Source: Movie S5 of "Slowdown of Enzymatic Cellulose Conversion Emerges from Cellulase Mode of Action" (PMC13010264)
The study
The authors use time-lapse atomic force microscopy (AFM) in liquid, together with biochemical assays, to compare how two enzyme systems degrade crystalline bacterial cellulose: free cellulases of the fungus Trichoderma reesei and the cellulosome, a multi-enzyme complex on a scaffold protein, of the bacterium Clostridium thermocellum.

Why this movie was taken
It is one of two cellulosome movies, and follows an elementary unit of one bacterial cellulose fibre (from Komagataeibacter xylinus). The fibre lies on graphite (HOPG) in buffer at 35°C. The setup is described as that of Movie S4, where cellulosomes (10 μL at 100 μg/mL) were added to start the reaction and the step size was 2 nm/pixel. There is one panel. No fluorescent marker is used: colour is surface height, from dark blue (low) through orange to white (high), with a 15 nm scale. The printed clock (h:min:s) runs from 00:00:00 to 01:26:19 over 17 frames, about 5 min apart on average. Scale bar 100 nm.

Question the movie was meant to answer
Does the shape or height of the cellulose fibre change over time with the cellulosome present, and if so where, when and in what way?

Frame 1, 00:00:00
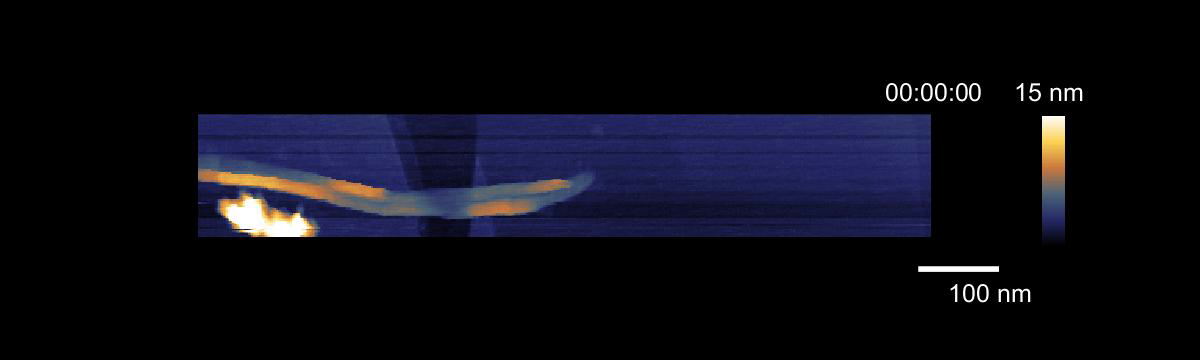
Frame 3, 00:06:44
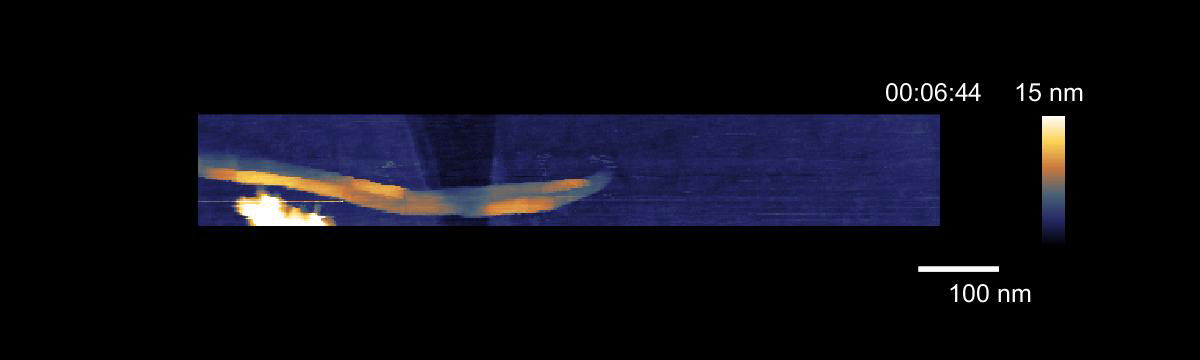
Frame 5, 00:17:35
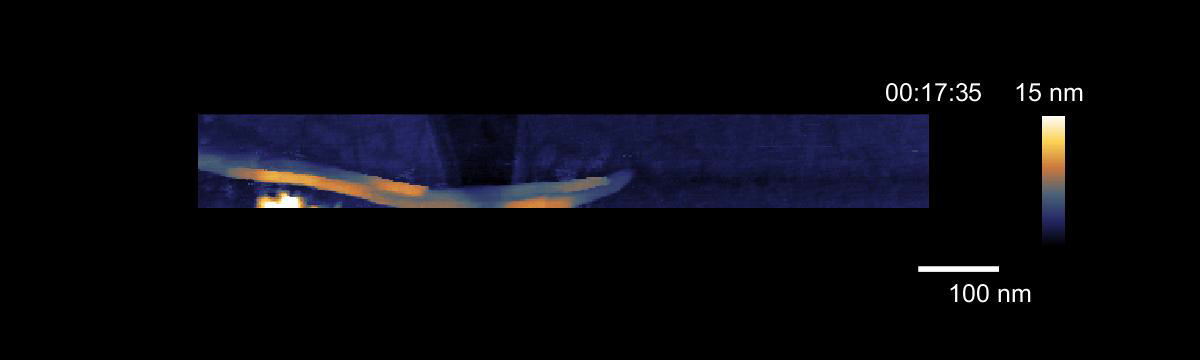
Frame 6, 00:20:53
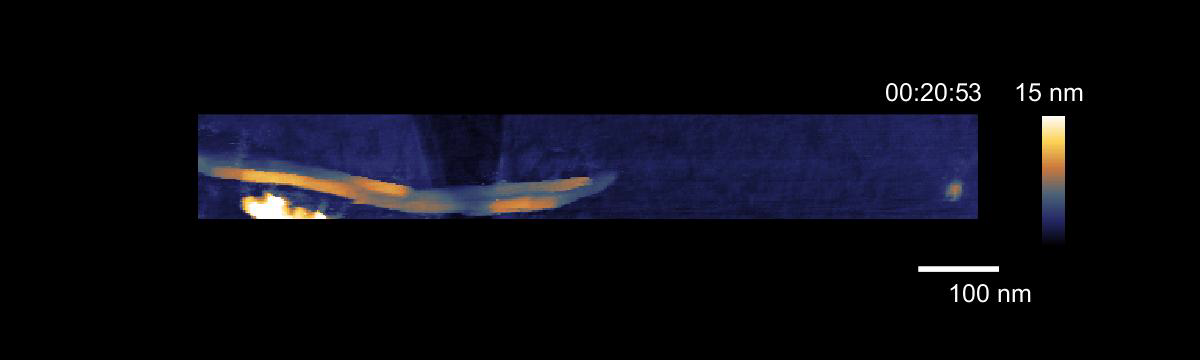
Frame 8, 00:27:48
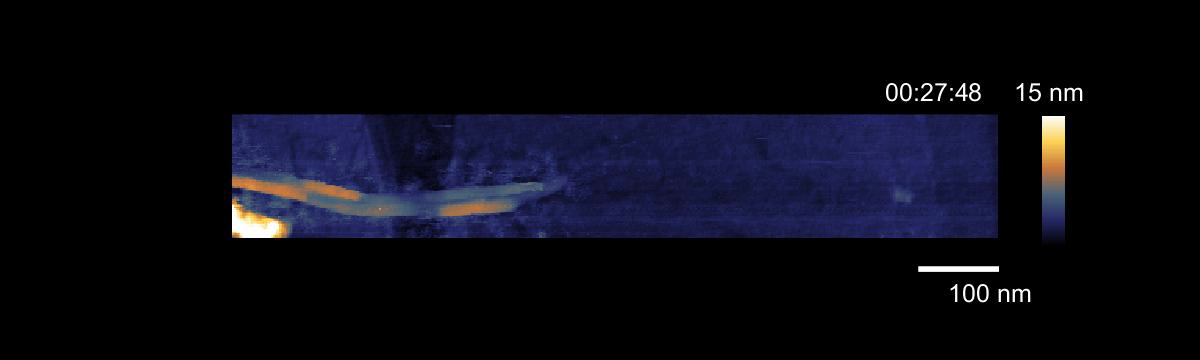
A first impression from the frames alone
Layers come off as whole pre-existing height domains, tallest first. Before any loss the taller strand already has plateaus with blunt ends: a tallest stretch (about 9.5 nm), then lower ones. Measured by eye from the strand's blunt end near the depression, the step that appears at 00:31:06 lies about 140 nm away, within roughly 10 nm of the earlier edge of the tallest plateau (about 130-140 nm in frames 1 and 7). The next piece to drop, about 70 nm long, between 00:37:55 and 00:44:31, also runs from that edge to the next old boundary. The removed units therefore seem to be defined by the crystal and not by where an enzyme happened to land. This suggests that a stacked sheet or sub-fibril bounded by old ends comes off as a unit: either its processive removal is finished between scans, or it is cut and detaches. The notes record the bounded drops but do not link them to the initial boundaries.

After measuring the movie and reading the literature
Cellulose strand erodes in blocks near old edge
In one cellulose strand eaten by bacterial cellulosomes, two neighbouring stretches are lowered at different times and share one sharp border, which sits about 7 nm from a height step that was there before the damage; an enzyme-sized particle sits at that border too.

This concerns one border in one strand; no independent cellulosome scan was available to repeat it. Movie S4 shares its clock and crop bounds with S5 and its gap opens inside a clipped plateau, so it lends no support.

What is seen: after conversion to height and registration on the graphite depression, the undamaged strand shows three stable plateaus. The tallest ends at 277.6 px (SD 1.5, frames 1-7), the middle one near 325 px, an upper sub-strand near 384 px. The first reader's distances are right: the step at 00:31:06 lies about 141 nm from the blunt end, the old edge about 133 nm. Between frames 7 and 9 the tall side lost 4.2 nm and the other 1.7 nm, with the border at 272.0 px. Between frames 10 and 11 the other side lost 2.4 nm and the first 0.4 nm, with the border at 271.7 px. One border thus separated losses at two different times.

What fails: the block did not leave at once (9.0, 7.2, 4.8 nm over frames 7-9, in the small part in view). More than the proud layer went, because the step inverted. Two pieces of equal height lost 2.9 and 1.7 nm, so height does not set the order beyond the tallest block. The second block's right edge is its own old end still standing, so it is not a second match.

Is the 7 nm displacement compatible with one boundary? A simple tip model says yes for tip radii of roughly 5-12 nm, though the new step is sharper than the old ramp and the tip radius is unknown to me. But a random border would fall that close to some old boundary with probability 0.21-0.32, and the gradient test for frames 7-9 is not significant. Fig. S17B shows no soft spot there by eye.

What is untested: cause. An enzyme-sized particle appears at the border with the first loss. It may have cut or shielded there, or stalled at a defect. Digestion and detachment cannot be told apart at this frame rate.

The paper reports nicking and segment removal and bulk volume, not this registration, in what I read. Earlier work by PMC10877591 already describes segment dislocations of about 2 nm, halting there and whole-microfibril removal over about 58 nm; PMC8576811 describes stepwise loss and attack at defects. I read this as a single new example of known behaviour.

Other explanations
Bound cellulosome or aggregate sets the edge by chance landing, cutting or shielding: about 25%. For: it appears with the first loss at 273-279 px and stays; chance proximity to an old step is 0.21-0.32. Against: halting at a defect would look the same. Shown: co-location. Untested: which came first.
Tip removal of a loosened piece, or a tip/force change, as main cause: about 10%. For: heights fall 1-2.5 nm over most of the strand in frames 7-9 and the tall part of S4 collapses in the same interval; PMC8576811 reports tip removal of loosened fibrils. Against: a tip change cannot make a local border with reversed later loss; the paper states no-enzyme controls showed no removal, data not shown.
Shielding by the lobed mass: about 3%. It extends past the border to about 315 px.
Registration or colour artefact: about 2%. Landmarks stable; border visible in raw frames.

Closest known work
Nearest: PMC10877591 (passages opened). Same: cellulosome on bacterial cellulose, dislocations between microfibril segments seen as about 2 nm height differences, movement limited to smooth segments, halting at larger defects or fibril ends, whole-microfibril removal over about 58 nm. Left as new: one overlay of a loss border on the pre-loss profile, with the neighbour removed later from the same border.
PMC8576811 (opened). Same: cellulosome removes volume and height in discrete large steps, attacks at defects, internally ending fibrils seen as sudden height decreases, loosened fibrils moved by the tip. Differs: no matching of lost blocks to old steps in what I read.
PMC9442579 (abstract opening only): multilayer removal by cellulase clusters. PMC9968341 (abstract opening only): breakpoints in plant nanofibres.

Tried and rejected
Misregistration as the cause. One drop at 00:31:06 (two rounds). Strictly tallest first. Only the proud layer leaves (step inverts). Second piece's right edge as independent support (trivial). Loss gradient vs initial gradient by circular shift: f7->f9 not significant; f8->f9 in S4 p = 0.28 and all later S4 intervals p = 0.10-0.91; later S5 p values low but partly trivial. S4 as replication (same scan, clipped). Soft spot at the border in Fig. S17B: none seen by eye. Tip-broadening model: compatible with one shared boundary.

